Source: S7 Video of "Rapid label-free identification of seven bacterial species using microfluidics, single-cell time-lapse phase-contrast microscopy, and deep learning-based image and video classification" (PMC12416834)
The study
The authors film seven bacterial species in a microfluidic "mother machine" and test whether neural networks can tell the species apart from phase-contrast images or time-lapses alone. They also test spatially downsampled images, as a stand-in for lower-resource equipment.

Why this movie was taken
It illustrates the downsampling steps for one species, Staphylococcus aureus (a coccus; strain ATCC 29213, a laboratory isolate cultured in Mueller-Hinton medium). All columns show the same single trap at the same time. The number above each column is the pixel width of the classifier crop, from 52 (original) to 3, reduced by Lánczos downsampling. Traps are about 1.5 µm wide and hold a single column of cells; a physical stop at the top of the trap retains cells while letting fluid pass. Images are unlabelled phase contrast taken with a 100× oil objective; the Viridis colours only represent grey level, not a fluorescent marker. Frames were taken every 2 min; the movie has 35 frames. No clock or scale bar is printed.

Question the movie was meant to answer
What can be seen of the cells and their behaviour over time in the trap, and how does this compare across the image resolutions?

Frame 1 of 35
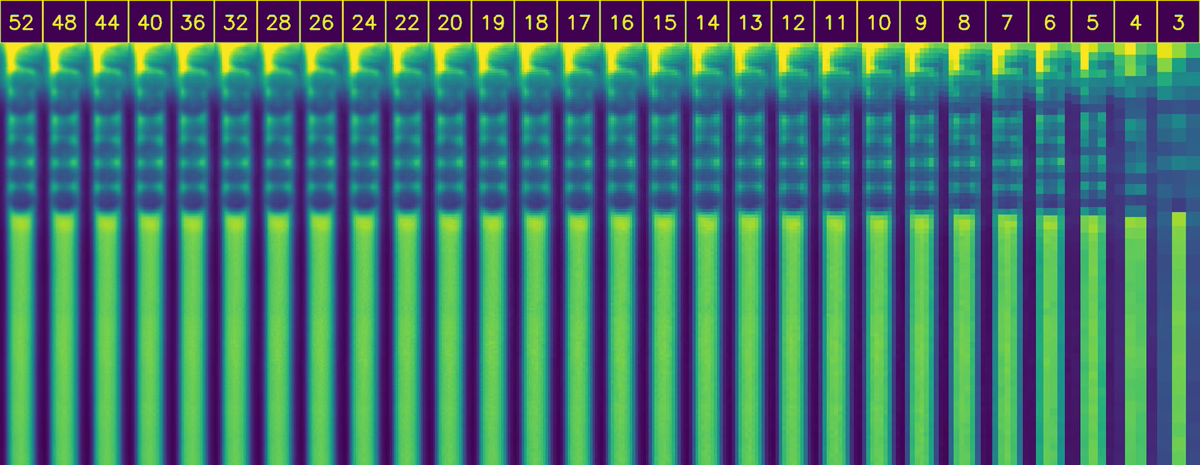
A short file of *Staphylococcus aureus* sits against the stop of a trap about one cell wide, with most of the channel toward the open end still holding only medium. Dense cytoplasm makes each coccus dark in phase contrast. About four or five cells are stacked here, and the brighter notches between them, strongest at the side walls, are probably medium-filled gaps where rounded cells curve away from each other and the wall. The cell nearest the open end shows a convex free face.

Medium flowing past should keep the cells fed. In other work, *S. aureus* enlarges modestly, builds a septum across its middle using FtsZ-guided wall synthesis, then splits abruptly into two daughters, with successive division planes roughly perpendicular. In rich medium a cycle often takes about half an hour, so these 68 minutes could cover roughly two. Since the stop blocks one end, growth should push the file toward the open end. One still cannot tell a septum from a contact between separate cells, so the cell count is provisional, and growth cannot yet be judged.

The columns test how much of this biology survives coarser sampling: individual cocci stay distinct to roughly 10 pixels, fade over the next few steps, and at 3–4 leave mainly occupied versus empty trap.

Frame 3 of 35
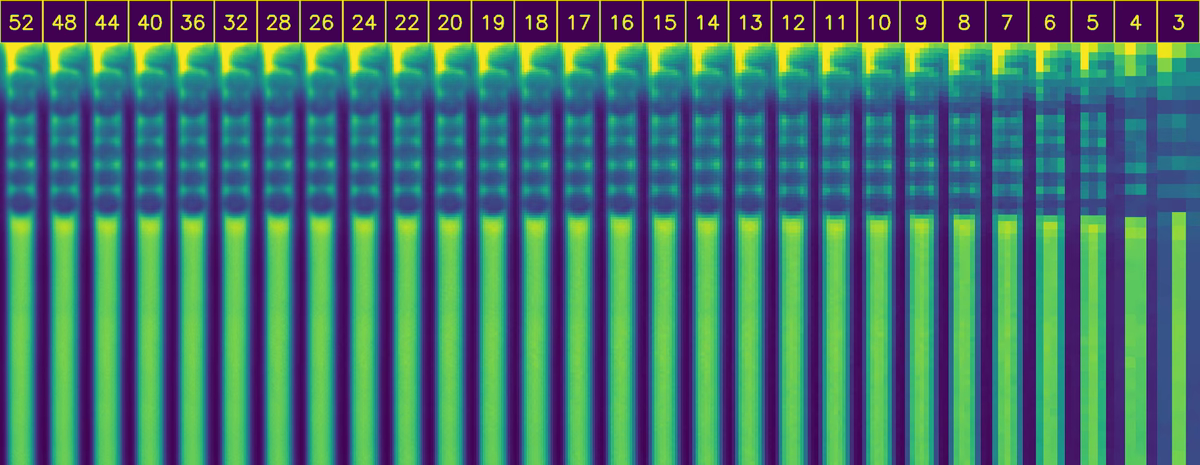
The cocci are probably growing slowly without dividing. Over these 4 minutes the free end of the file creeps roughly a tenth of a micrometre toward the open end. The stop and walls hold still, and the shift continues in the same direction across both steps, so stage drift is unlikely. The contacts nearest the stop barely move while those nearer the open end move more, as expected if small gains in cell length add up along a file blocked at one end. Slight loosening between cells could look the same, and the advance is close to the resolution limit, too small to give a doubling time.

No new notch appears, so no cell has visibly split. Any growth is presumably wall synthesis at the surface or at a septum, driven outward by turgor, but phase contrast cannot separate these.

At 3 pixels the edge of the file has not moved at all: advances smaller than a pixel are mostly lost there.

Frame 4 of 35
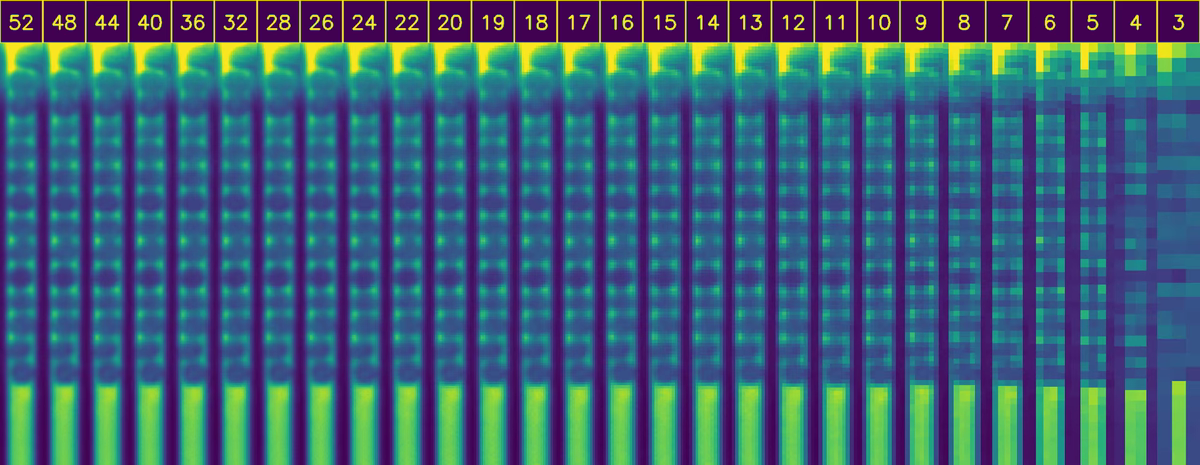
The trap has most likely gained cells from its open end. The file more than doubles in length in one 2-minute step, from about five cocci to about twelve, far faster than *S. aureus* can grow or divide. The contacts nearest the stop stay almost where they were, and the former free face now sits at a cell-to-cell contact with about seven more cocci beyond it. Growth within the file would have spread and displaced those contacts.

*S. aureus* is non-motile, so flow or pressure probably carried the newcomers in, perhaps as a cluster of daughters still attached to each other. The entry itself falls between frames. The original five cocci keep the same spacing and the same pattern of notches, so replacement of the whole file, or a long break in the recording, is unlikely.

Notches often brighter at one wall suggest slightly off-axis packing. The free end alone is therefore no longer a measure of growth.

Even 3 pixels registers this jump in occupancy, but not how many cells arrived.

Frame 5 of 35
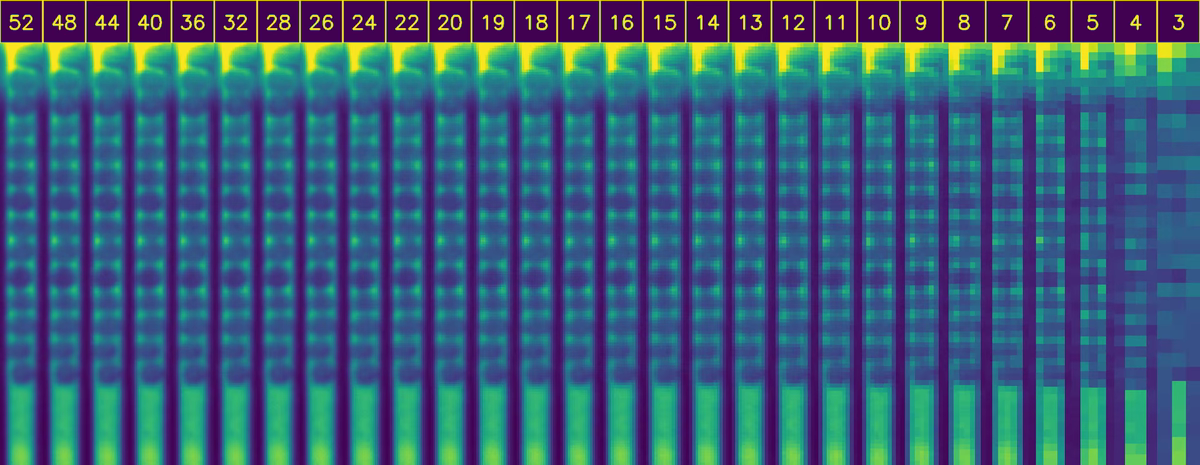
The newly lengthened file stays put, so the cocci that arrived in the last step are lodged in the trap rather than passing through. Still about twelve cells are present, the contacts hold almost the same positions, and any advance of the free end is only a few hundredths of a micrometre, too little to claim growth. No cell has visibly divided.

The last one or two cocci near the open end seem to have settled slightly: the bright gap beside their contact is now stronger at the opposite wall, and the end cell sits off-axis. Small cocci in a trap this wide can probably roll or shift a little, with fewer neighbours to hold them at the free end.

The medium beyond them darkens fairly evenly over roughly the next 2 µm and then returns to its earlier brightness, while the cells, the stop and the walls barely change. A lamp or exposure change is therefore unlikely. Something may have altered the fluid in this stretch, or unresolved material may have entered with the cells, but nothing is resolved there and the cause stays open. Even the coarsest columns register this dimming, but not the end cell's tilt.

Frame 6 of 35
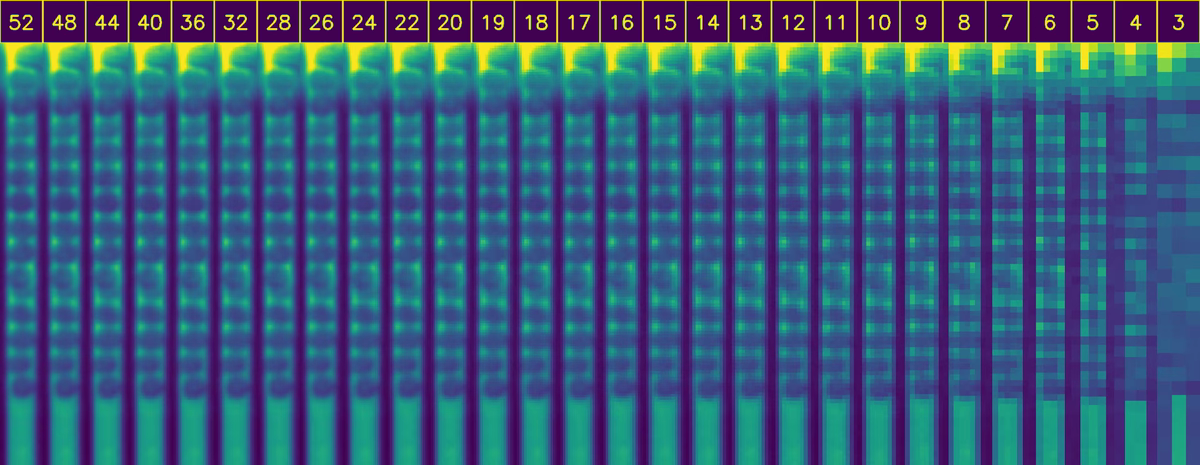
One coccus in the middle of the file has abruptly lengthened by nearly a third, probably because it split into two daughters that have hinged apart. Contacts on the stop side barely move, while every cell on the open side shifts outward by a similar distance, about half a cell. One local event has therefore pushed the neighbours ahead of it nearly as a block, unlike the slow creep seen earlier.

The previously dark, round cell is now paler, with bright gaps at opposite walls and opposite ends, as expected if two daughters lie obliquely. In other work, *S. aureus* daughters separate within milliseconds when the peripheral wall cracks around a finished septum, so a whole separation fits easily between frames. No clear boundary yet divides them, however, and a cell or pair rolling lengthwise could look similar; a persistent new contact would favour division.

At 3 pixels the push shows as a one-pixel advance, but its source is lost.

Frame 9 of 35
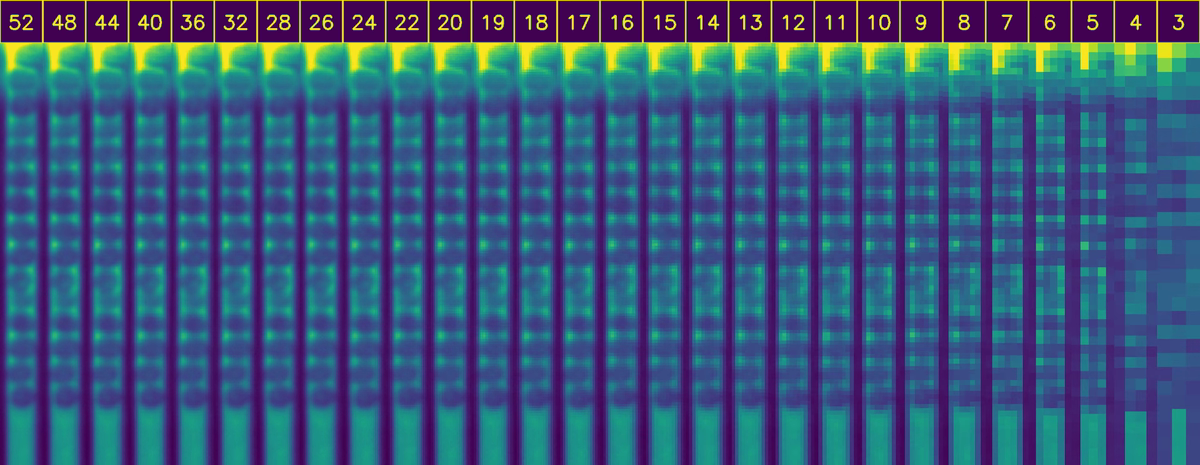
The mid-file unit that jumped in length keeps stretching. This fits two sister cocci opening further apart and growing, rather than one cell that rolled and settled. It gains roughly another sixth of its length, nearly all of it by the second of these three steps, and then nearly holds. The neighbours toward the open end are pushed outward almost as a block, by about a third of a micrometre.

The unit now spans about one and a half neighbouring cells. It stays pale, with a bright strip along one wall, as if the sisters lie obliquely with medium beside them. No full new contact crosses it, so division remains probable but unproven.

Contacts nearer the stop creep outward by smaller amounts that add up along the file, consistent with slow growth there. The whole file lengthens only about 3% in 6 minutes, modest for a fast cycle, although growth in width would be missed.

At 3 pixels the push is a single-pixel step; the unit's internal structure is lost.

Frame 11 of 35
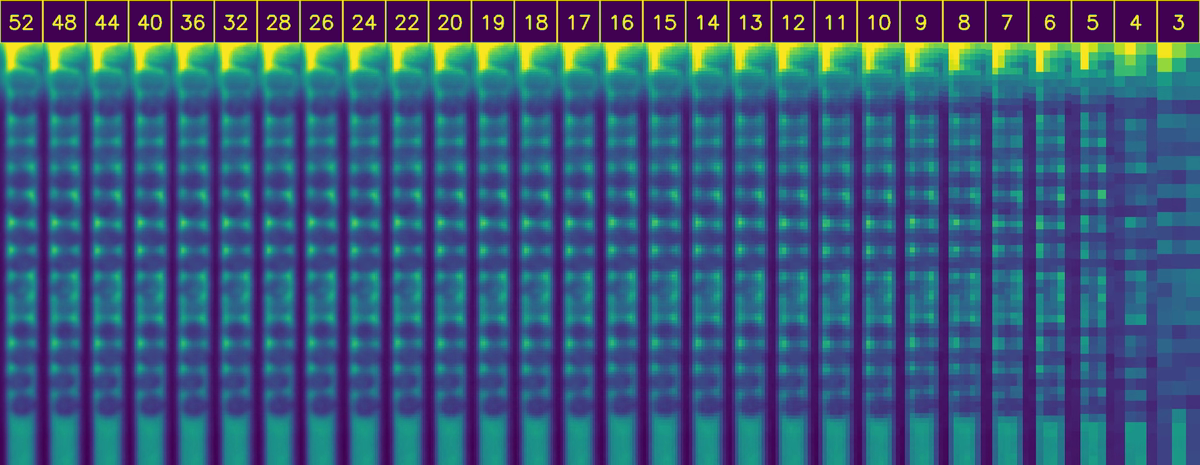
The push on the file now comes mainly from one coccus, three cells stop-side of the pale unit, which has probably tilted as it lengthens. Contacts nearest the stop stay put, while this cell gains about a tenth of its length, mostly in the second step, and its stop-side neighbour gains a little less. The two cells between it and the pale unit barely lengthen. Everything beyond moves outward together by roughly a quarter to a third of a micrometre. The pale unit itself gains only a few per cent, so its sisters, if that is what they are, have mostly settled.

A gain of that size in 2 minutes is abrupt for wall growth alone. Medium now shows along one wall at this coccus's stop-side end and along the opposite wall at its other end, and its dark body sits obliquely between them. Turning of an already elongated cell, or daughters starting to hinge apart, would both do this. No new contact appears, so no division is established here or in the pale unit.

At 4 pixels the free end steps by one pixel; at 3 the edge stays in place and the next pixel only dims.

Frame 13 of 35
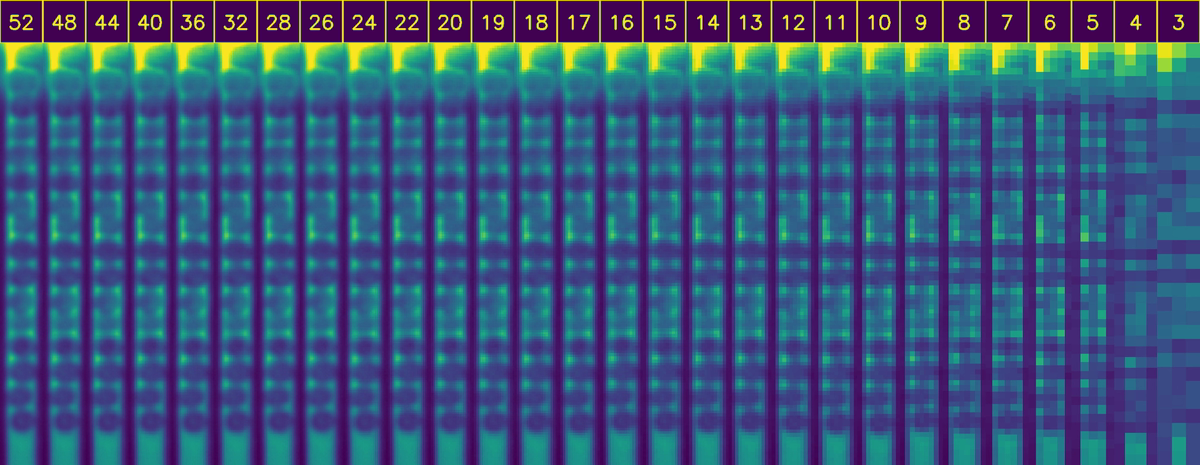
A second coccus, on the stop side of the pale unit, has probably just split. In the last 2-minute step it lengthens by about 30%. Contacts on its stop side hardly move, while all the cells on its open side shift outward by a similar 0.4 µm or so. In the step before, there was only slow creep.

This is the coccus that already lay obliquely. It now turns pale and shows bright medium along one wall at one end and along the opposite wall at the other, as expected if two daughters have hinged apart obliquely. Turgor probably drives such a snap once the outer wall over the septum gives way. The earlier tilt may have been a cell already elongated before separation.

This repeat strengthens division over rolling for the first unit, which has a wall notch midway but no full contact. The events are about 14 minutes apart, so these cells are not splitting in step.

At 3 pixels the push only partly darkens the next pixel of open medium, much as the creep did before it; at 4 the free end steps by a full pixel.

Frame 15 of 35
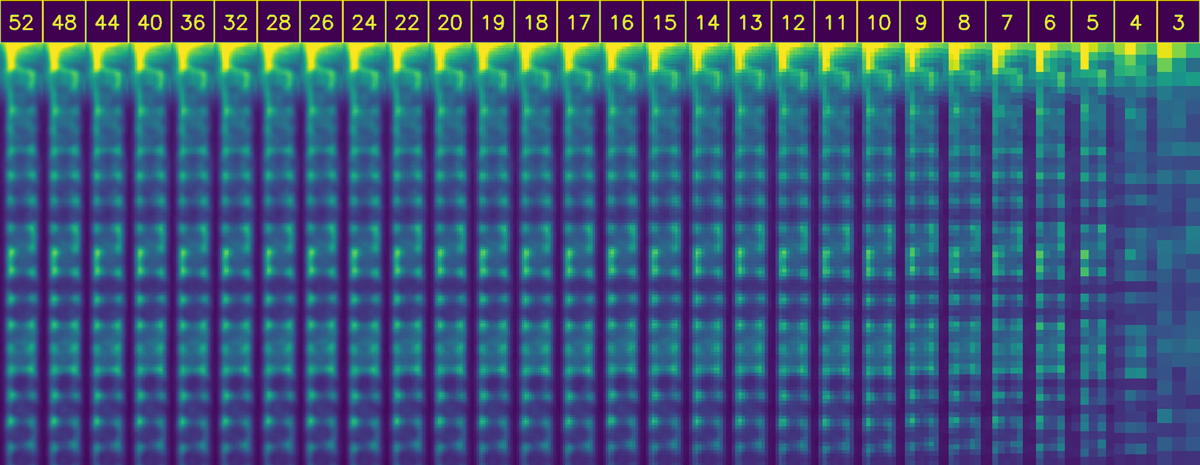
The file has been pushed outward from its stop end, most likely because two neighbouring cocci there split and opened almost together. After 2 minutes of slow creep, every contact shifts by about 1.2 µm in the next step. Spacing along the rest of the file barely changes, so nothing farther out drove this push.

Close to the stop, a dark coccus has become a pale unit about 40% longer. The rounded body lodged at the stop itself, probably another cell, has lengthened even more and supplies over half of the push; medium now runs along one wall of its inner part and the opposite wall of its outer part, as if two daughters lie zigzag. Both resemble the earlier units read as sisters hinging apart, and the push exceeds any single earlier one. If they were sisters themselves, near-synchrony would be natural. A cell forced in past the stop remains possible.

The first pale unit now shows a clearer pair of notches midway, which favours division there.

The end cell now runs out of the imaged area, so the free end cannot measure growth. At 3–4 pixels the open medium disappears, but the source of the push is unreadable.

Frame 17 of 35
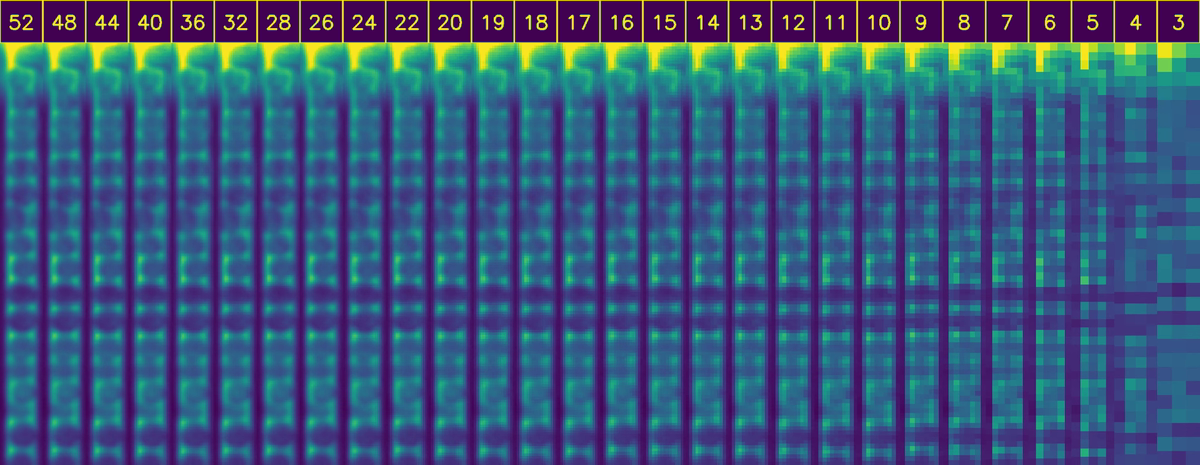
Another coccus has probably split, this time just on the open side of the first pale unit. The file creeps by less than a tenth of a micrometre in the first step. In the second, this previously dark cell lengthens by roughly half and turns pale, like the earlier units read as sisters hinging apart. The dark neighbour beyond it stays dark and gains only a little length, but is carried outward by about 1 µm. No contact yet crosses the new unit, so rolling remains possible.

Only about half of that push comes from this cell. Smaller gains nearer the stop, including the second pale unit stretching further, add up to the rest, and one contact there becomes one-sided, so those cocci are probably tilting as they press together.

The first pale unit keeps its midway notches while being pushed, strengthening the case for two daughters.

At 3–4 pixels the splitting cell's paling leaves a trace, but its ends and the split itself cannot be read.

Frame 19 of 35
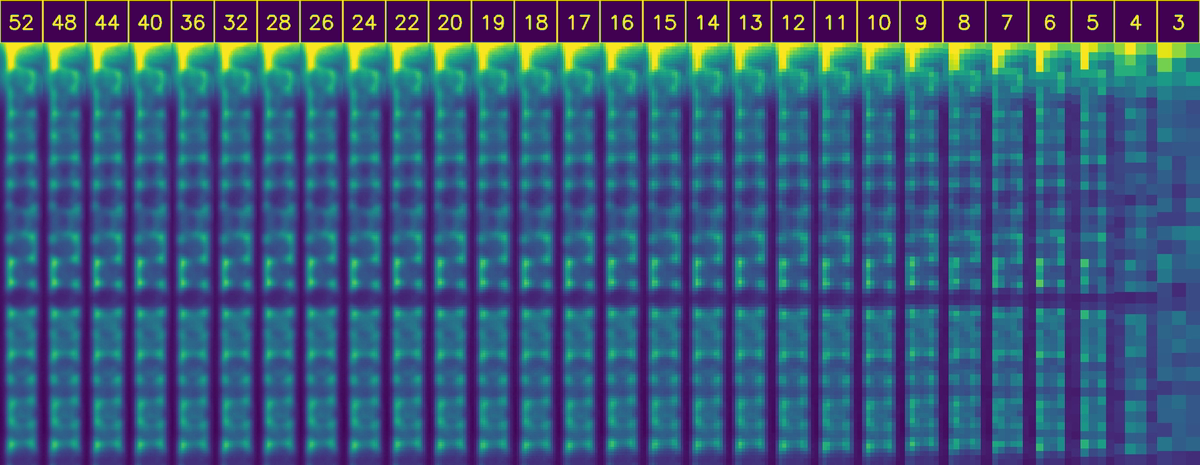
Another coccus has probably split, this time the dark cell just on the stop side of the first pale unit. The first step brings only slow creep, including a slight further stretching of the most recently split unit. In the second step the dark cell lengthens by nearly half and turns pale. Contacts on its stop side move only about a tenth of a micrometre or less, while everything beyond moves outward as a block by about 0.6 µm. This single cell accounts for roughly three-quarters of the push.

No contact crosses the new unit yet, so rolling is not excluded. The first pale unit rides outward with its midway notches and spacing almost unchanged, as expected of two settled daughters. The pale unit nearest the stop is also gaining a midway notch, stronger at one wall.

The dark cell just stop-side of the new unit has not opened, so even adjacent cocci are out of step; its darkness may mark a cell yet to separate.

At 4–8 pixels two dark bands become one, betraying the change; at 3 the pattern is ambiguous.

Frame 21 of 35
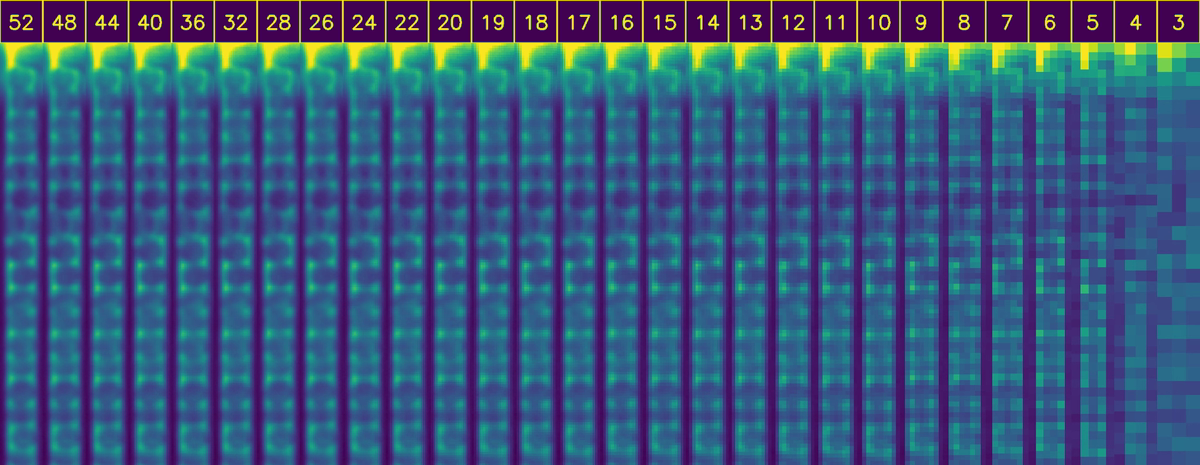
The dark coccus flagged in the last note has now probably split as well, about 4 minutes after its open-side neighbour. The first step brings only slow creep of about a tenth of a micrometre. In the second, this cell lengthens by about half and turns pale, while its stop-side contact moves only about a tenth of a micrometre and everything beyond moves outward by roughly 0.8 µm. This supports reading the dark, compact state as a cell not yet separated. The short lag would suit sisters inheriting similar cycle timing, but their ancestry was not seen.

The neighbour that opened earlier now carries a clearer pair of notches midway, only faint one step before, and has lengthened by almost a tenth. That strengthens division over rolling: its daughters have probably rounded or grown enough for medium to fill the crease between them. The new unit has at most a faint notch at one wall. Nearer the stop, another dark, round coccus remains unopened.

At 4–8 pixels the loss of the continuous dark band registers the event; at 3 it remains ambiguous.

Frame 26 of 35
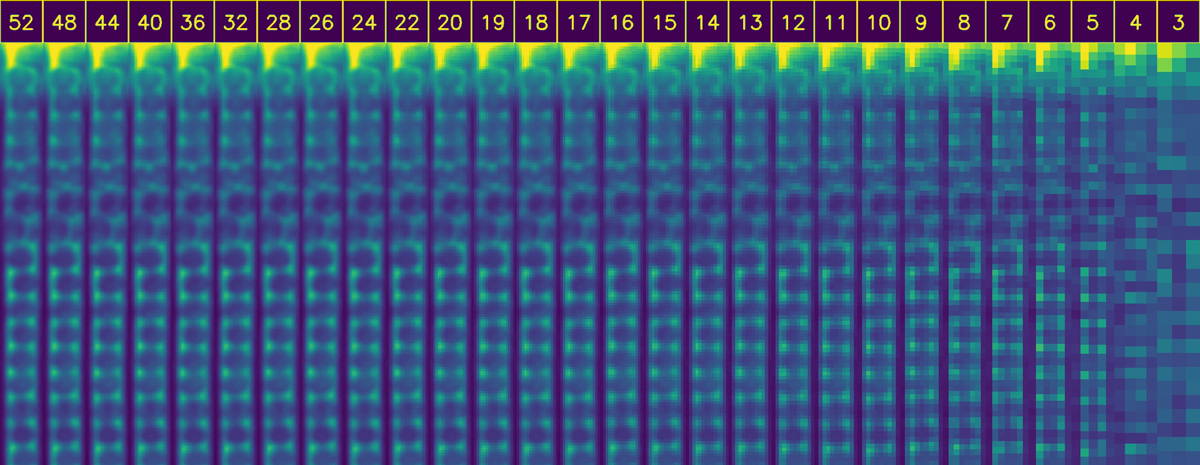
The file has shifted from abrupt splitting to slow growth and settling. Over these 10 minutes no coccus suddenly lengthens. Contacts near the stop move only 0.1 to 0.2 µm, while displacement builds along the file to about 0.7 µm at the outermost visible cells, as expected if small gains add up. At that pace the visible file lengthens by about 5% in 10 minutes.

In the open half, the notches midway along the pale units sharpen and most now resemble ordinary contacts, leaving an almost evenly spaced row of units about one coccus long. Probably the sisters are rounding up and separating further, letting medium into the creases. This is the strongest support so far for reading those earlier lengthenings as divisions, although realignment of tilted pairs could add to it.

Nearer the stop, the dark, round coccus still has not opened. Just on its stop side, the contacts turn irregular around the middle of the interval, so those cells have probably tilted or begun to crease; without a push, I would not call it a split.

At 5–7 pixels the regular contacts survive as a ladder; at 3–4 they blur together.

